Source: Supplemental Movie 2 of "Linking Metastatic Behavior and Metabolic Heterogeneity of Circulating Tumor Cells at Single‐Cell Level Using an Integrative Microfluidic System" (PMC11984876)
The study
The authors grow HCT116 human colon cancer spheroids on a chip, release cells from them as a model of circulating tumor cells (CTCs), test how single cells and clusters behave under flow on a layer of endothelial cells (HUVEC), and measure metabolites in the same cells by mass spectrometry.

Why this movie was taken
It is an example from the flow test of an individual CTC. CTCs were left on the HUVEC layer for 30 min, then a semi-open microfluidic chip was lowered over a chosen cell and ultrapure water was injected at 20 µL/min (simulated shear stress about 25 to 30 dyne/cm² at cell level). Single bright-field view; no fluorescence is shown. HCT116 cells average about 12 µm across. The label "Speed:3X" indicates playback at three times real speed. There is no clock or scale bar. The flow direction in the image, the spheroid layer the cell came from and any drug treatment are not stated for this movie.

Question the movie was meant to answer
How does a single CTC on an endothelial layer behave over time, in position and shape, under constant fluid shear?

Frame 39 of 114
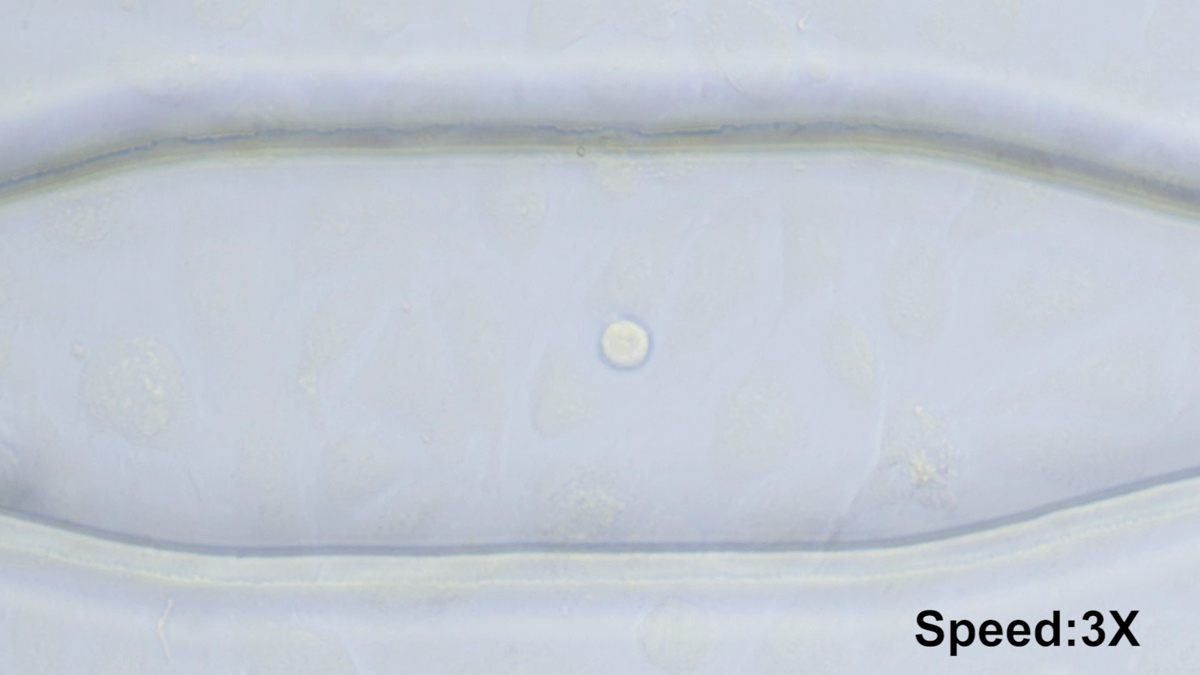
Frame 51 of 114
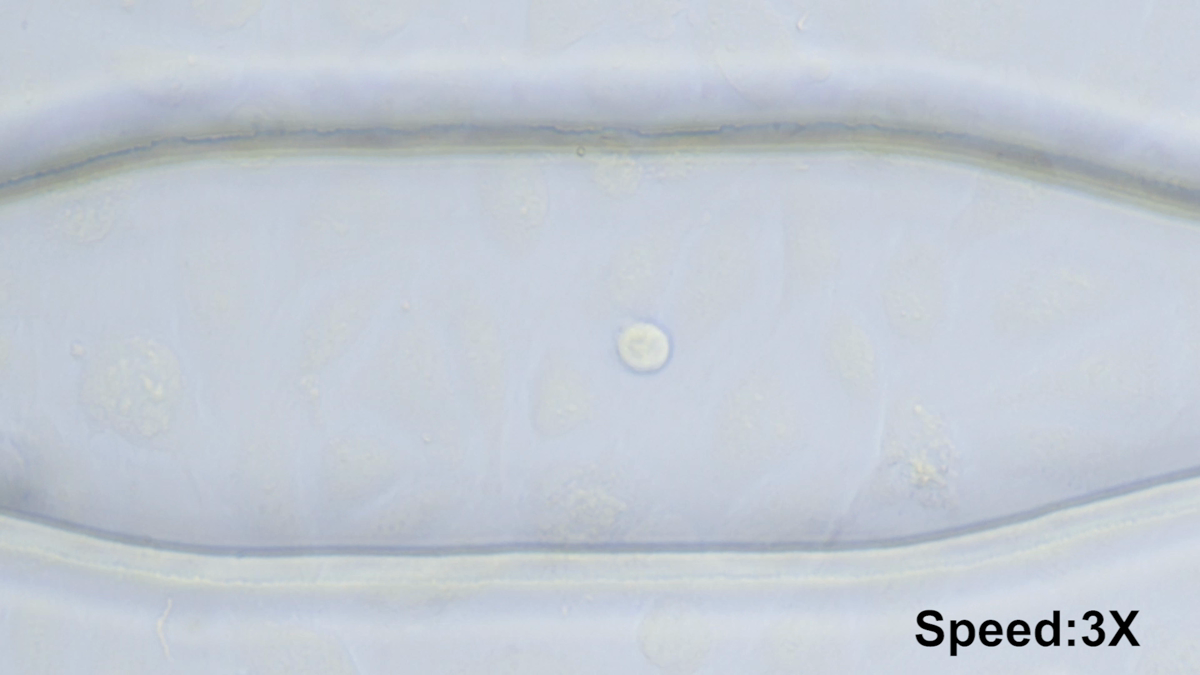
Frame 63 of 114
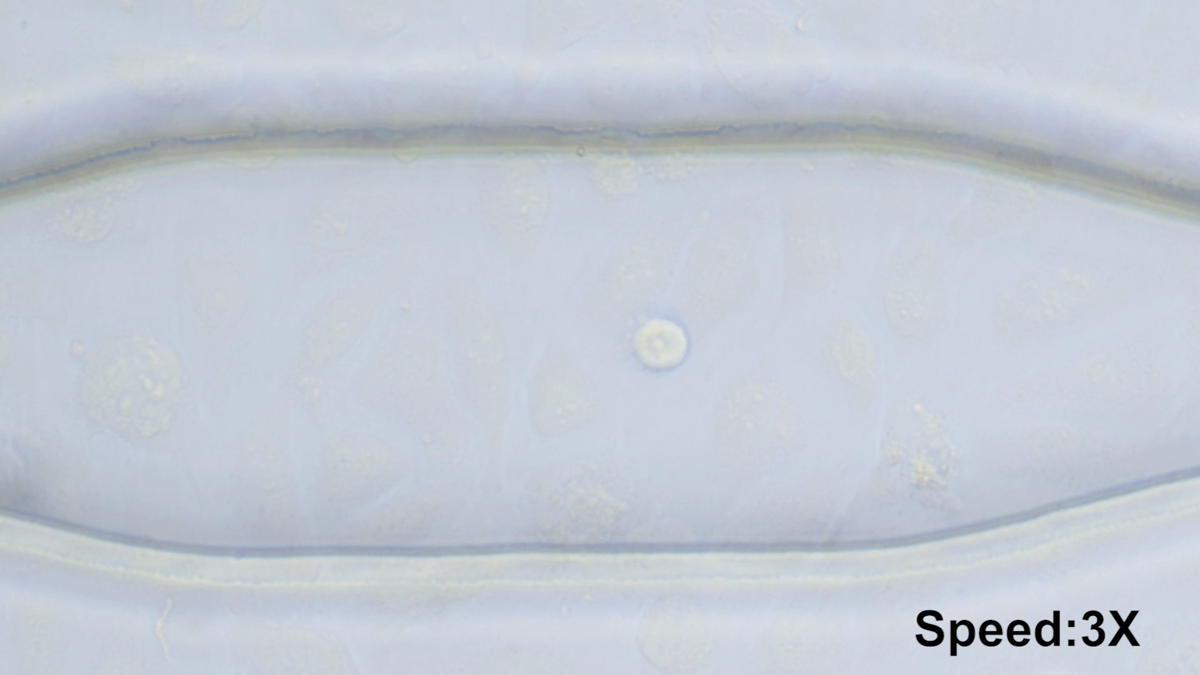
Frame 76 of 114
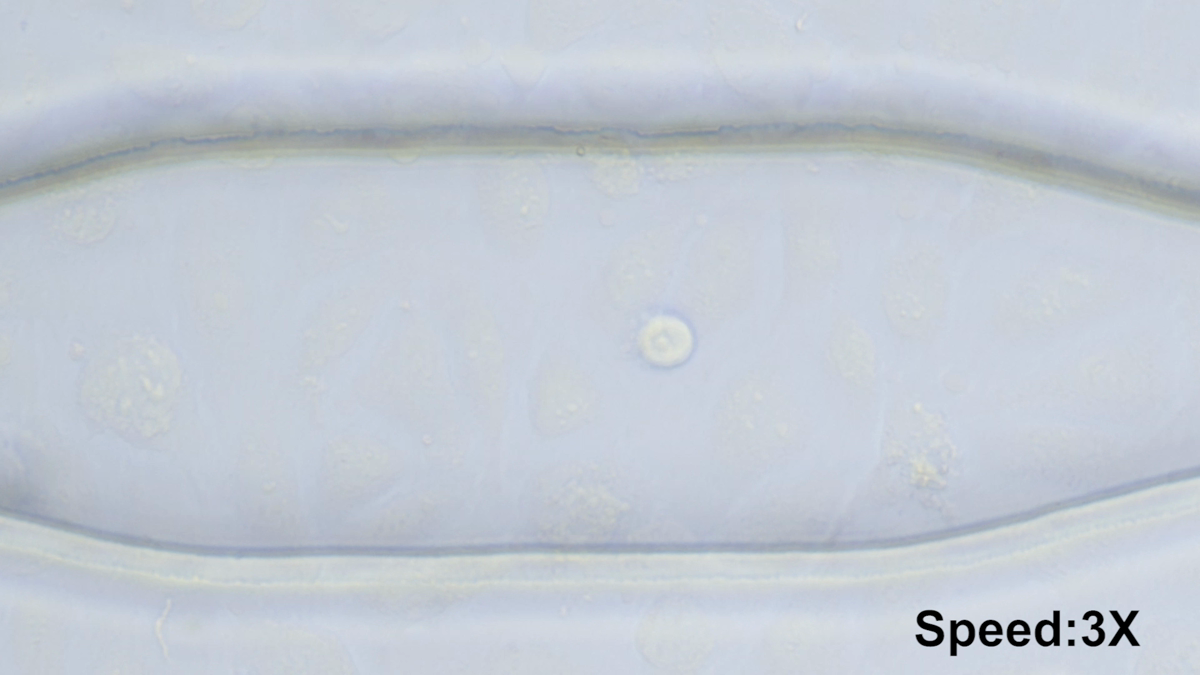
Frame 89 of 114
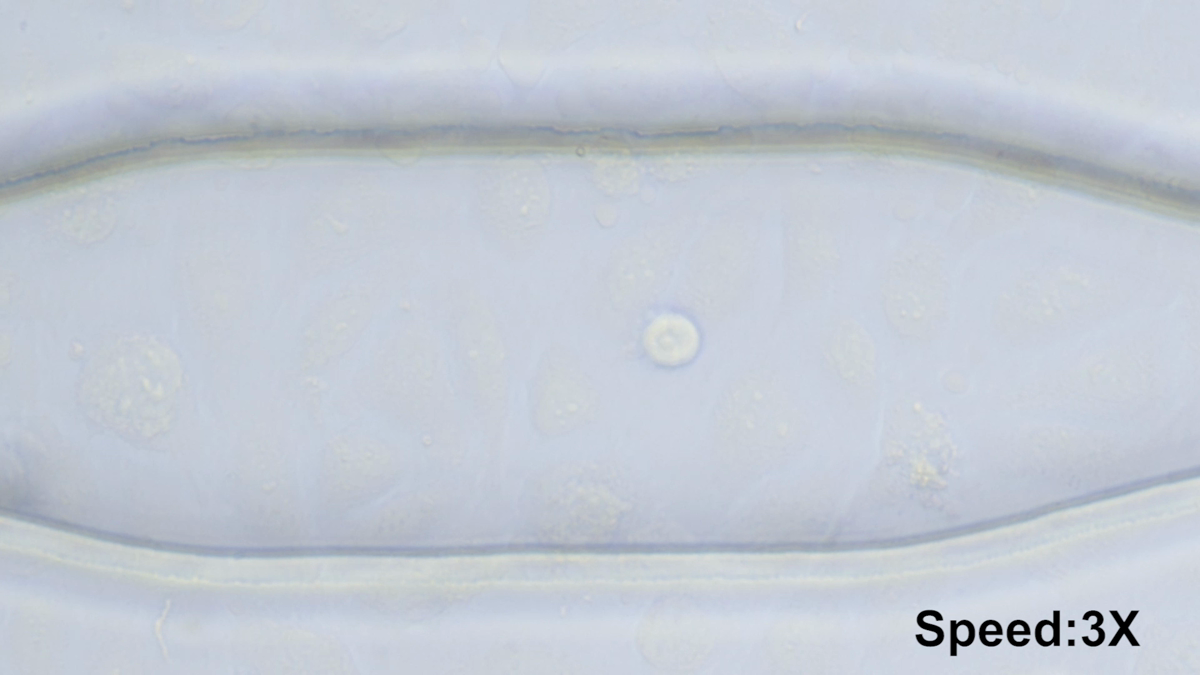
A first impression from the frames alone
Cross-stream reversal: the tumor cell drifts toward one wall, then back toward the side bearing its fringe while it slows. Seen: the cell drifts toward the lower wall by about a fifth of its diameter up to about frame 51, then reverses and drifts back toward the upper wall for the rest of its stay, recovering most of that offset. HUVEC landmarks do not share this drift. The notes call the path only 'slightly oblique'. The reversal comes as the fringe on the upper, upstream flank becomes obvious and shortly before the long slowdown. Inference: a body held by an off-axis tether and pushed by flow should swing until the tether lines up with the stream, moving toward the anchor side and losing speed. Part of the near-stall could then be tether geometry rather than stronger or more numerous bonds. No tether reaching a fixed anchor is resolved, and the fringe travels with the cell, so a longer unseen tether or a gradually extending one is needed. Curved local streamlines or uneven adhesion are alternatives.

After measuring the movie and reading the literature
Sheared tumor cell swerves sideways, then partly returns
In one movie, a tumor cell pushed by flow along vessel-lining cells shifts about a quarter of its width sideways, then turns back and slows while spots trail behind it; the cause, perhaps trailing attachments or a patchy surface, is untested.

What cannot be claimed comes first. No anchor, membrane label, side view or flow tracer exists for this movie, and the single-anchor test did not favour a tether. The cause is untested.

What is seen, in 1 cell of 1 movie: a colon cancer cell pushed along endothelial cells moves about 11 px, a quarter of its width, toward the lower wall until frame 48, turns, recovers about two thirds by frame 76, and then holds its line. Both outline fits, and the upper and lower edges taken separately, reverse, though the lower edge returns less because the cell enlarges. 25 endothelial granules move about 0.3 px while the cell moves 3 to 9 px. One patch of debris shifts about 1 px, one way only. The observation therefore stands, with an earlier start and a plateau that the first reader missed. Streamwise speed falls about eightfold between frames 33-48 and 72-81, mostly after the turn.

Does a tether explain it? The order of events fits: upper-left spots appear, the cell turns toward them, left spots appear, the upward motion ends. The first reader's note that the fringe travels with the cell is not fully right: the farthest of four spots moves only 0.40 as far as the cell and keeps its lateral place. But a second left spot moves about 0.85, the other two about 0.7 to 0.8, and cell enlargement explains part of that. The farthest spot's identity is uncertain at one step. It also lies on the wrong side to pull the cell upward. The path steepens as a swing should at frames 48-72, yet a parabola fits nearly as well as an arc, and the best upstream anchor lies far off to the side. Body rotation is less than the turn of the path. One fixed tether is thus unlikely; several slipping attachments remain possible, about 40%.

Uneven adhesion or surface relief is as likely. Cells in 3 of 4 other movies drift sideways, and both tracked cells of one cluster turn back. No other movie shows a single cell with this reversal and fringe. Swelling in pure water is a further contributor: the cell's edge radius grows from 21.5 to 26.3 px, which the paper reads as flattening.

The paper's Figure 3 shows the slowing and loss of this cell type of behavior but no lateral track or tethers; its supplement adds none in text. Trailing tethers with jumps, and sideways deflection by uneven receptors, are known in blood cells. What remains new is one lateral reversal of one tumor cell. Beads, a membrane label with a side view, and isotonic buffer would decide its cause.

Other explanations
1) Uneven adhesion or HUVEC relief steering the contact patch (about 40%, level with the tether reading). For: lateral drifts in 3 of 4 other movies; walls level; guidance by uneven receptors is known (PMC3110418). Against: does not by itself explain the farthest spot lagging. No adhesion map, untested.
2) Osmotic swelling in ultrapure water, with blebs or peeling footprint remnants as the fringe (about 13% as cause of the path; more likely a contributor to slowing and release). For: edge radius 21.5 to 26.3 px, dark rim 24.0 to 30.8; enlargement also in S4 and S5; CHO cells in distilled water swell and lose attachment (PMC7750460). Against: steady enlargement gives no reversal. Defocus may inflate the rim; volume was not measured.
3) Curved local streamlines (about 6%). Against: level walls, down and up motion within about 100 px of travel. No beads, untested.
4) Stage drift or segmentation error (about 1%): granules, two fits and both edges speak against it.

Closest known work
Nearest: PMC4928115 (opened, passages): rolling neutrophils form load-bearing trailing tethers; a break gives a forward microjump; grape-like beads on tethers. Same: trailing beaded material and a final jump. Differs: labelled leukocytes on P-selectin, side view. Left as new: a sideways reversal in one tumor cell on HUVEC; its tether cause is not shown.
PMC3110418 (opened, passages): HL60 cells are deflected sideways along slanted P-selectin edges. Same: uneven adhesion gives lateral motion; differs: printed patterns.
PMC8230032 (opened, passages): neutrophil tether review, speed jumps on breakage.
PMC5349612 (opened, passages): uneven adhesion around rolling HL60 cells.
PMC7750460 (opened, passages): swelling, blebs and loss of attachment of CHO cells in distilled water, no flow.
PMC13115945 and PMC8280113: listings only, not opened.

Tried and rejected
A check cropped off the top of the cell; only its registration is kept. A check failed at the frame where the cell is gone; a check on missing background frames. The S1 track after frame 34 loses its fit points. The subpixel tracker merged the second left spot into the farthest one, so its 0.05 value is discarded and only its local maxima are quoted. Single fixed anchor: tested, not favoured. Whole-field drift: rejected. Fringe direction before frame 55 is dominated by rim halo and is not used; at 57-59 and 94 it is weak. In the first version I understated the right HUVEC patch shift and overstated a graded lag; both are corrected here.

